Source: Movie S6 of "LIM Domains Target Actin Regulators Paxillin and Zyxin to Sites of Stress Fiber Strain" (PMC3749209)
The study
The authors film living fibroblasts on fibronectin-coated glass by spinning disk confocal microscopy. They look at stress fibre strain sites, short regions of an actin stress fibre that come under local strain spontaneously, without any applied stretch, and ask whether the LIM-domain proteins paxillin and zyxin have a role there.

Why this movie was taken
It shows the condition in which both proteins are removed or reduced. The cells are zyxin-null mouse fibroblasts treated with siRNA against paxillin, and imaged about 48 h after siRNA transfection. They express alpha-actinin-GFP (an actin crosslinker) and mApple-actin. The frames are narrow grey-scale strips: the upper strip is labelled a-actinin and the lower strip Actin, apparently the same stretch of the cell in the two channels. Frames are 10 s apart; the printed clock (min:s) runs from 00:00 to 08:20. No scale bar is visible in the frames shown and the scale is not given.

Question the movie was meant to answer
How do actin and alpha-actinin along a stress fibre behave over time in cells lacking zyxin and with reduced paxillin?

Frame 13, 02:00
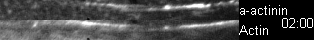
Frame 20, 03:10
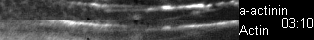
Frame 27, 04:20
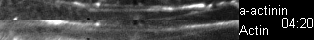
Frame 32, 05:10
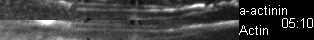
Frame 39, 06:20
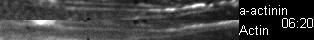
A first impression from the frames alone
The lengthwise split may end at the alpha-actinin focus, as if a crosslinker knot stopped the bundle unzipping. Seen: a compact alpha-actinin focus forms at about 01:50 and lasts to the end. The bundle resolves into parallel strands from about 02:50. From about 05:00 the two strands on the steadier side appear to converge at or just before this focus, and the bundle beyond it stays bright. Known: alpha-actinin crosslinks actin filaments laterally. Inference: the focus may be a local, zyxin-independent lock that contains damage without refilling the gap. The notes treat the focus as compacted material and do not link it to where the split ends. The strands could instead only overlap there in projection.

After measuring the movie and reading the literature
Fibre fork near crosslinker spot; no lock shown
In one failing stress fibre, two thin strands appear to join a little short of a bright alpha-actinin spot, but the fork was there before the spot brightened and drew away while the spot stayed, so nothing shows that the spot stops the fibre from splitting.

What cannot be tested comes first. This is one event in one cell, in projection, without perturbation. None of four other movies opened shows alpha-actinin. Whether filaments are joined at the spot, and whether the spot stops anything, is untested.

A stress fibre in a fibroblast without zyxin and with reduced paxillin slowly pulls apart. The first reader saw parallel strands come together at a bright alpha-actinin spot and suggested a lock that stops the bundle unzipping.

The spot and a fork near it are real. The spot drifts from x 167 to 174. In 10 of 13 four-frame windows, in both channels, the upper strand is last resolved 8-14 px short of the spot's centre, about 0.7-1.2 um. That steadiness is what a junction would give, and it overturns my first impression, from noisier single frames, that the fork wanders freely.

The timing does not support a lock made by the spot's appearance. The same stripe is present in frame 1, with signal 95 against 110 at the end; the rise at frames 11-19 is largely transient and occurs in actin too. Two strands are already resolved in frames 1-4. The fork lies 10-12 px from the spot before the brightening and 9-12 px after it. In the last 3 of 13 windows it withdraws to 15-23 px although the spot persists. No split is seen to advance and halt.

Other evidence is mixed. A synthetic strand 4 px above the ridge at the spot was recovered in 31/41 alpha-actinin and 38/39 actin trials, so glare alone does not explain the join: the upper strand probably merges, comes closer than 2.5 px, or fades. Signs of it beyond the spot occur in 3 of 13 alpha-actinin windows, are weak in actin, and resemble actin signal from frames 1-8, so I do not claim that it passes. A lower strand lies beyond the spot in 13 of 13 windows, but can be followed beneath it well in only 2 of 13 and along the whole stretch in 1 of 13; late in the movie it closes on the bundle.

The best reading is a fork present from the start beside an ordinary alpha-actinin stripe, made obvious as the dense left flank slides away. A stripe that was already a lock in frame 1 cannot be excluded.

The paper shows this event as a kymograph, with the alpha-actinin band visible, and reports slow pulling apart without stabilisation; it does not discuss a fork. Figs 2 and S1 show other conditions. Nearest known: actinin at branching sarcomeres in worm muscle. What remains new is one unexplained fork.

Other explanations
(a) Passive junction: the strands truly merge near an ordinary stripe, with no stopping function, about 18% as a distinct account (it overlaps the best reading). For: steady distance in 10 of 13 windows and the injection test. Against: join lies 0.7-1.2 um short of the focus centre and withdraws late.
(b) Crosslinker lock halting the split: about 8%. For: steady distance and lasting focus; alpha-actinin is known to stiffen stress fibres. Against: fork precedes and ignores the brightening; no split is seen to advance and halt; a lower strand is found below the focus, though fully covered in 1-2 of 13 windows only. A stripe that was already a lock at frame 1 is not excluded.
(c) Projection, blur or glare only: about 4% as the sole cause. The injection test argues against glare for strands 4 px apart; convergence below 2.5 px is untested.
(d) The 01:50 brightening is partly a transient two-channel object: likely (actin 60 to 92; similar blobs elsewhere). It concerns the brightening, not the fork.
(e) Bleaching or saturation raises the focus/bundle ratio (0.56 to 0.98, bundle 170 to 112): contributes.

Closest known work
Nearest opened: PMC11383985 (passages): actinin colocalises with actin at branch points and bifurcating sarcomeres of C. elegans muscle. Same: actinin at forks. Differs: muscle, no damaged stress fibre. Left as new: at most one fork near an alpha-actinin stripe in a failing fibroblast stress fibre, with no shown function.
PMC3749209 (opened): same movie, slow pulling apart, no fork or focus.
PMC11118565 (opened, passages): alpha-actinin crosslinks rebuilt filaments in zyxin-dependent repair at strain-site cores; differs in site and zyxin dependence.
PMC11347286 (opened, passages): alpha-actinin solidifies stress fibres; no fork.
PMC5477492 (opened, passages): alpha-actinin puncta are regular, trackable stress-fibre features.
PMC4714978 and PMC3711034: search openings only: lateral fusion of arcs; paxillin at AFM-damaged fibres.
No paper on a focus arresting a lengthwise split was found in 10 searches or fewer.

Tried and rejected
New focus at 01:50: rejected (same stripe in frame 1). Freely wandering fork: my own first claim, rejected by 4-frame windows. Strands hidden by glare at the focus: my own first explanation, weakened by injecting strands into real profiles. Upper strand proven to pass the focus: not kept (3 of 13 windows, weak in actin, similar actin signal in frames 1-8). Continuous lower strand throughout: narrowed to 1-2 of 13 windows. Simulated single strands gave 0/180 false calls and a 35% second strand 180/180 hits, but on clean Gaussians only. No repeated frames. Movies S1, S3, S4 and S5 cannot test the focus; no fork tracking was made in them.

